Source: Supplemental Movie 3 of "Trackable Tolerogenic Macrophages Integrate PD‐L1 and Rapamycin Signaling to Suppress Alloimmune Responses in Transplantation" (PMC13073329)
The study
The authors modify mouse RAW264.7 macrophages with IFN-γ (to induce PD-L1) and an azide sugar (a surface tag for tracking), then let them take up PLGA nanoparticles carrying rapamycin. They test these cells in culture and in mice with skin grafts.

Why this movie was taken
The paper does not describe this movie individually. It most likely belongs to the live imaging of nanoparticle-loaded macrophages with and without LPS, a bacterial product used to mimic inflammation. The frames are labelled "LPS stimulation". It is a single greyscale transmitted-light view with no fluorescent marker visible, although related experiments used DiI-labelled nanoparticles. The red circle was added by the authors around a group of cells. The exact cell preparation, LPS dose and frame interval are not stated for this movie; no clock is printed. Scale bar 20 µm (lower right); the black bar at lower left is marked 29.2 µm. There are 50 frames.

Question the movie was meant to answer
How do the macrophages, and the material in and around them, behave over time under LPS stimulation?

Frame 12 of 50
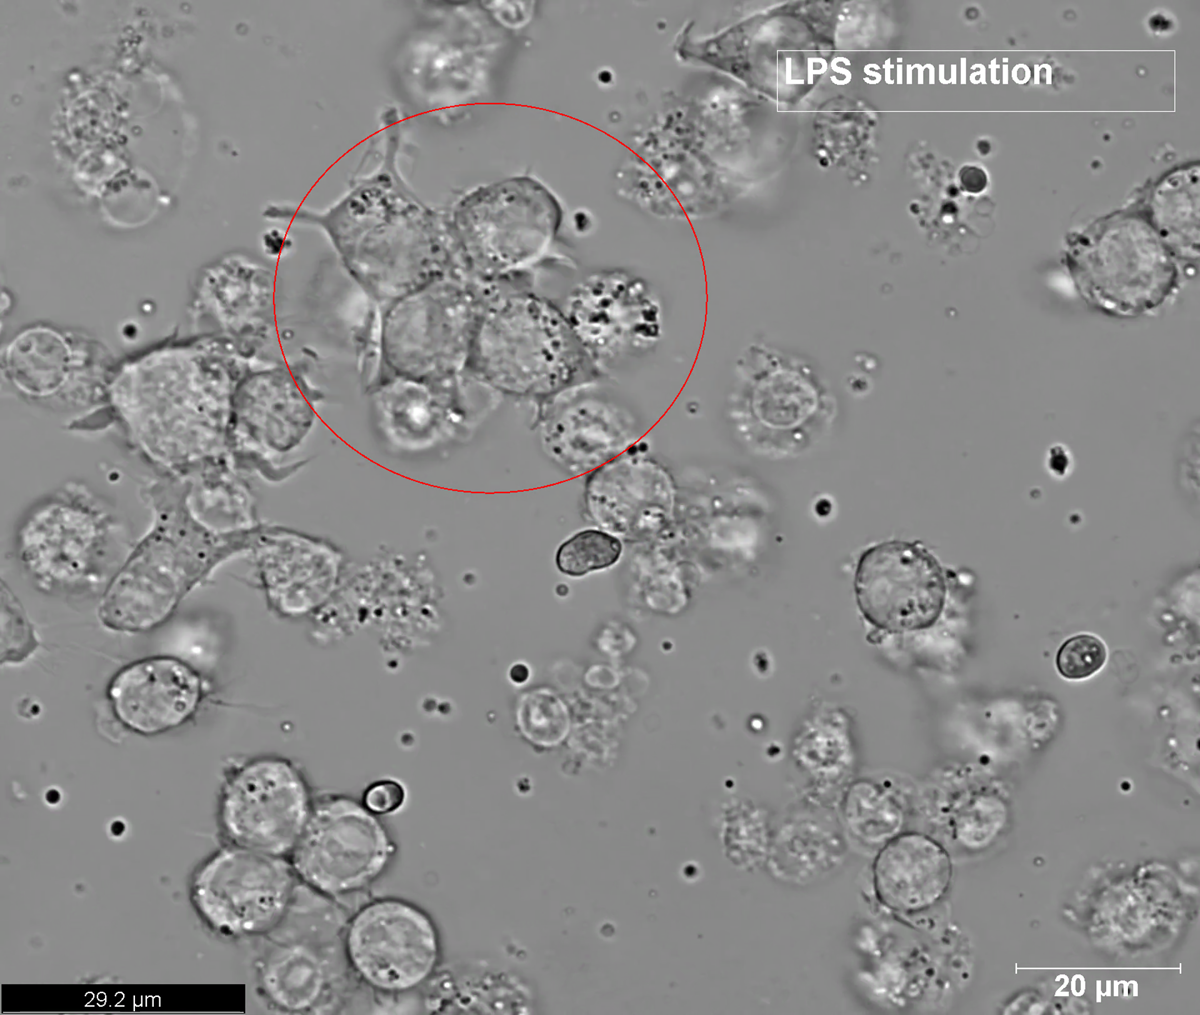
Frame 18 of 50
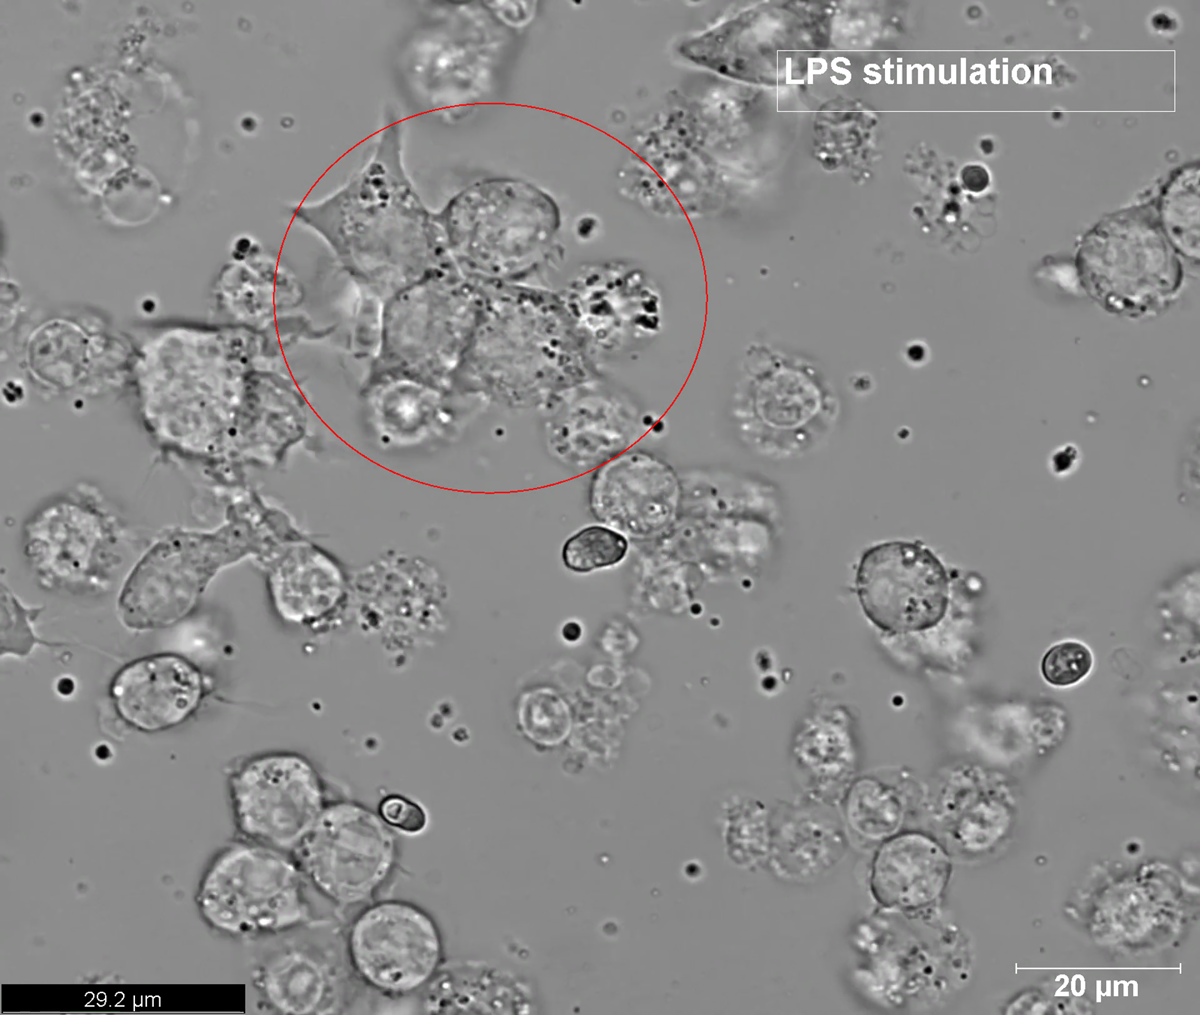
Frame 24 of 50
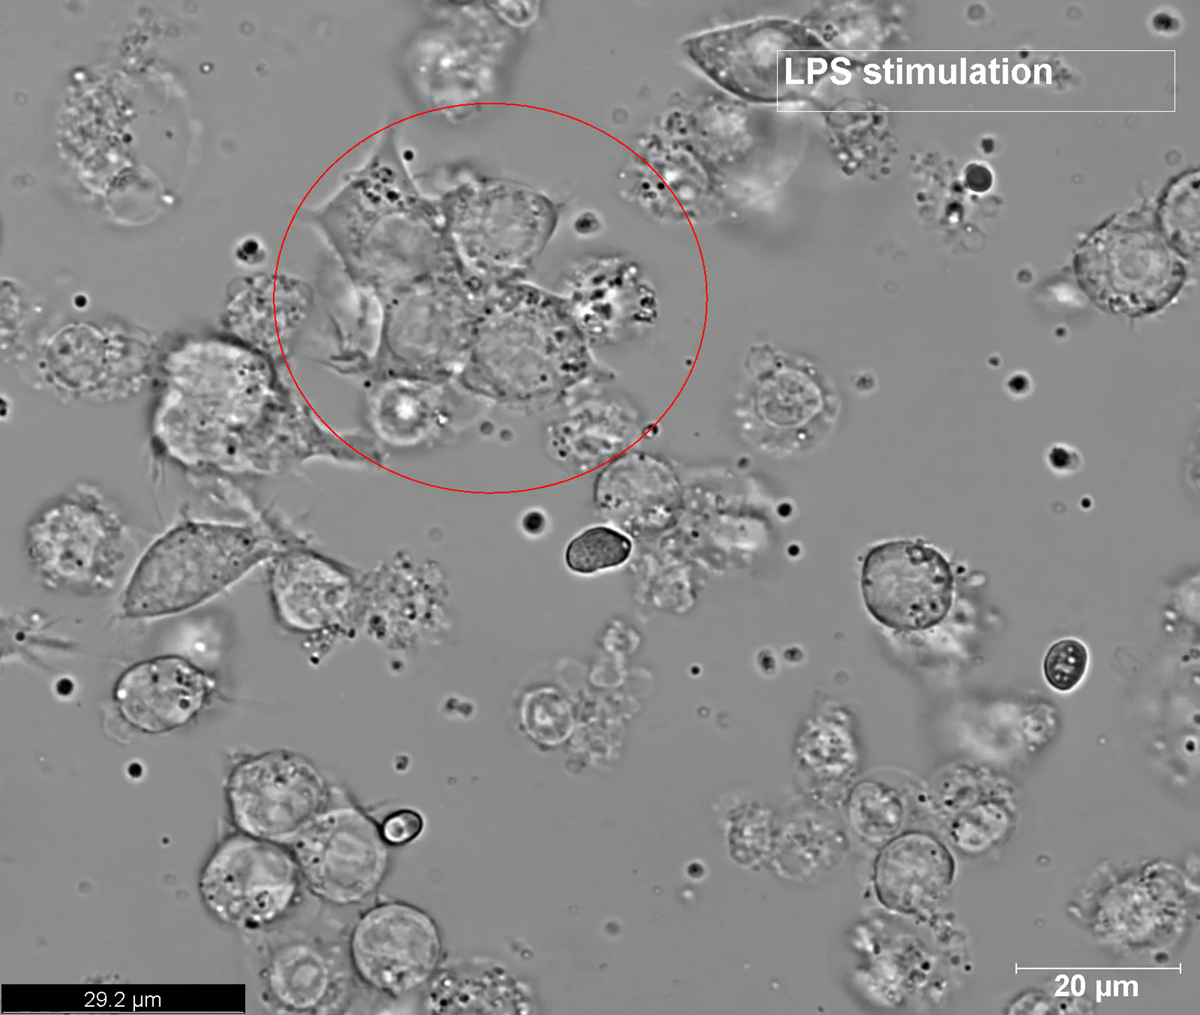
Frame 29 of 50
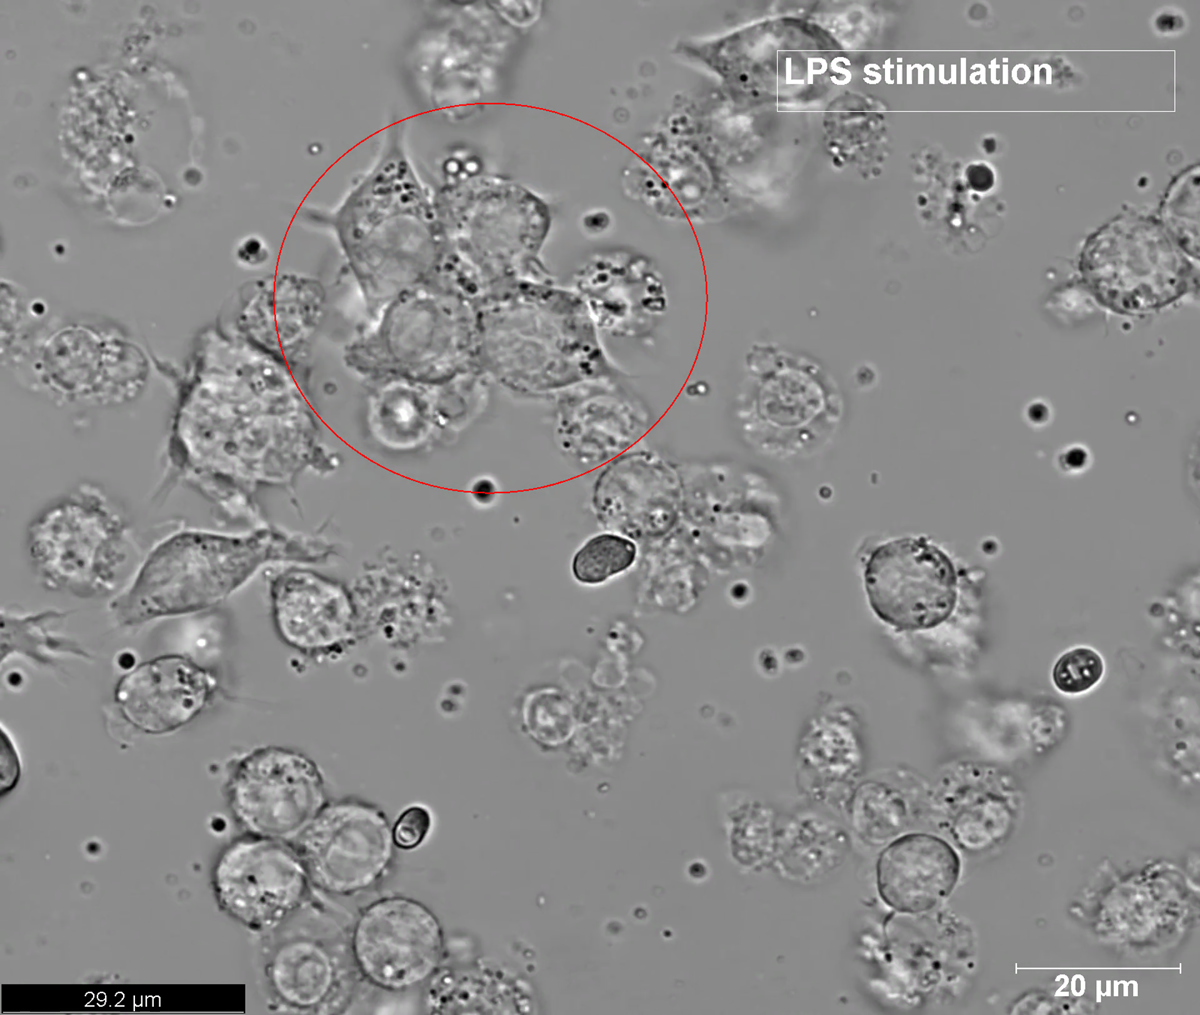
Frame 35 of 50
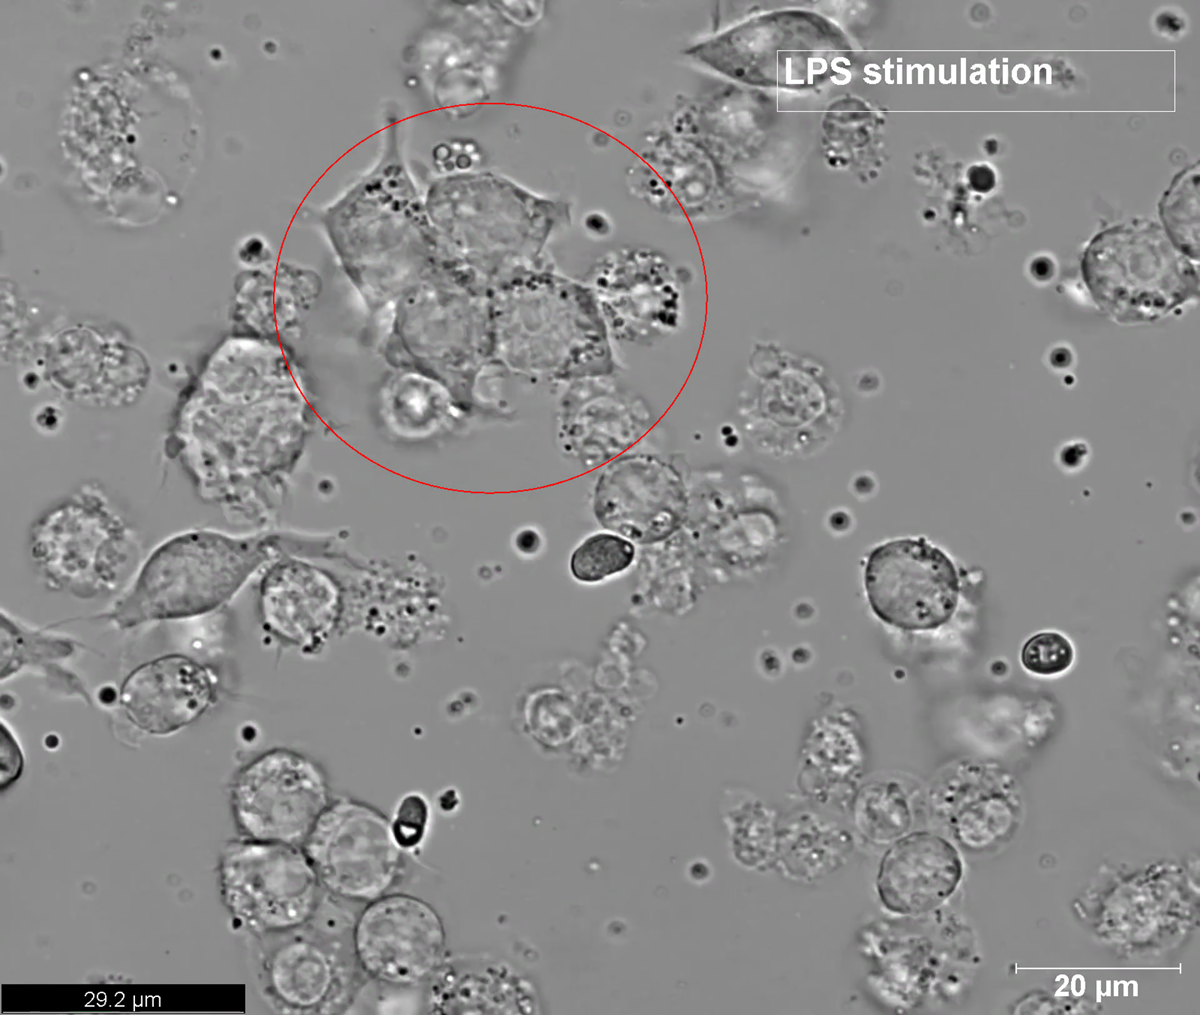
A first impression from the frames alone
Two bordering macrophages become one visible body within about ten frames. Seen: a clear dark border separates the two cells through frame 18. The smaller cell then sends a tapered process toward the circled group. The border breaks into patches by frames 23-24 and is gone by frames 29-31, and one rounded outline remains without re-separating through frame 50. Known: macrophages can fuse, engulf neighbours (efferocytosis or live-cell engulfment) or crawl over each other. Inference: the smaller cell was protruding just before it disappeared, so it was probably alive. That makes live-cell engulfment (entosis-like), fusion or overlap all more interesting than ordinary corpse clearance. The background does not mention cell joining, and joining would pool the cargo of two carrier cells.

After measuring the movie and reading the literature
Two touching macrophages come to look like one
In one pair of macrophages in one LPS-treated field, the visible border between the two is lost and they round into a single outline, but the images cannot tell whether the cells fused, one swallowed the other, or they simply lie on top of each other.

The claim kept is narrow: in one pair, in one LPS-labelled field, two macrophages come to share a single outline. How is untested. No membrane, nuclear or cytoplasmic label and no depth series exist, and my line filter for the seam failed its positive control, so seam loss rests on looking.

A large rounded macrophage and a smaller neighbour lie at the lower left of the authors' circle, divided by a dark seam through frame 18. The smaller cell extends a tapered process in frames 20-26 while the seam turns patchy. By about frames 29-31 the pair has one outline, which lasts to frame 50. That part of the first reader's account is correct.

Two details matter. In frame 28 the small cell's rounded contour is still visible at the lower right of the body. Later, lines cross the body in frames 33, 35 and 39-42; they might be folds, but the body is not plainly free of internal borders.

Depth gives a clue, not proof. A dye-filled granule at the base of the seam dims from frame 23 and drops sharply at frame 27, its peak halving from 86 to 44, while other cells keep their sharpness. The stage did not drift, but the same granule blurs again at frames 44 and 48, when nothing merges. Hand-drawn outlines give about 239 square micrometres before and 197 after, against 170 for the large cell alone. That fits stacking, rounding or engulfment and does not choose between them.

The untreated field provides a caution: one pair's border is hard to see around frames 29-35 and distinct again by frames 38-48, though those cells are flatter. The fluorescence companions show the same field, not a repeat, and their few granules cannot show mixing.

I favour stacking and rounding, about 45%. Fusion is about 25%, engulfment 17%, and retraction of one lobed or still-joined pair 13%. Against my reading, no second cell re-emerges in about 20 frames. The small cell was protruding and so probably alive, but that does not establish what followed.

The paper's text that I read uses the time-lapse for nanoparticle release, and Figures 2 and 3 show no joining; Figure S12 was unavailable. The nearest paper opened filmed 1808 osteoclast fusions through broad contact, a cup, or after one cell crawls over another (reviews). One unlabelled event adds little, so interest is low.

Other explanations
Plasma-membrane fusion, about 25%. For: broad contact, a protruding partner, one outline that lasts to the end. Fusion by broad contact or phagocytic cup is well described in osteoclast precursors, and IFN-gamma, used on the engineered cells, is linked to giant cells in a review. Against: small-cell contour in frame 28; later internal lines; RAW264.7 fusion in the passages I read was under RANKL. Test needed: nuclear count or dye mixing; not possible here.
Engulfment of a living or dying neighbour, about 17%. For: one cell is much smaller and the final area is only a little above the large cell alone. Against: no closed inner cell or vacuole is followed after frame 30. Protrusion in frames 20-26 argues against a corpse. Test needed: an inner cell followed in depth; not possible here.
Two lobes of one cell, or sisters still joined, retracting into one, about 13%. For: the pair is in contact at frame 1 and its history is unknown. Against: the small cell has its own round contour and a nucleus-like ring in several frames up to 16.
Global focus drift or a spliced movie: rejected.

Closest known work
Nearest: PMC6221100 (opened by passages): phase-contrast time-lapse of 1808 osteoclast fusion events; broad contact 45%, phagocytic cup 43%, 'from top', where one cell crawls on its partner first, 5.2%. Same: a pair in contact becoming one body in transmitted light. Different: human precursors with RANKL, nuclei counted, two observers. What is left as new: only that a similar-looking single event occurs in an LPS-labelled field of this carrier-cell study, without proof of joining.
PMC7554939 (opened by passages): review; collided cells very rarely fuse in minutes, and lamellipodial broad contact accounts for 64% of RAW264.7 fusions in one cited study.
PMC11600601 (opened by passages): review; IFN-gamma, IL-4 and RANKL drive macrophage giant-cell formation.
PMC8325834 and PMC6220184 (abstract openings only): leukocyte engulfment by cell lines; macrophage removal of living cells. Different targets.

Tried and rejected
Oriented line filter for seam strength: failed its positive control. Automatic texture outline: leaked into neighbours, not used. Brightness difference between the two sides: if anything it stayed high after the seam faded (18-32 grey levels in frames 26-33) and was low both before (7 in frames 8 and 12) and after (6-12 in frames 36-50); within-side scatter is 18-27, so it neither dates nor proves a merger. Red-channel cargo: one large seam granule and a few faint ones could be followed; they do not reveal mixing. Searches for nanoparticle-carrier macrophage joining and LPS-driven giant cells gave no direct match in what was returned, which is not proof of absence.

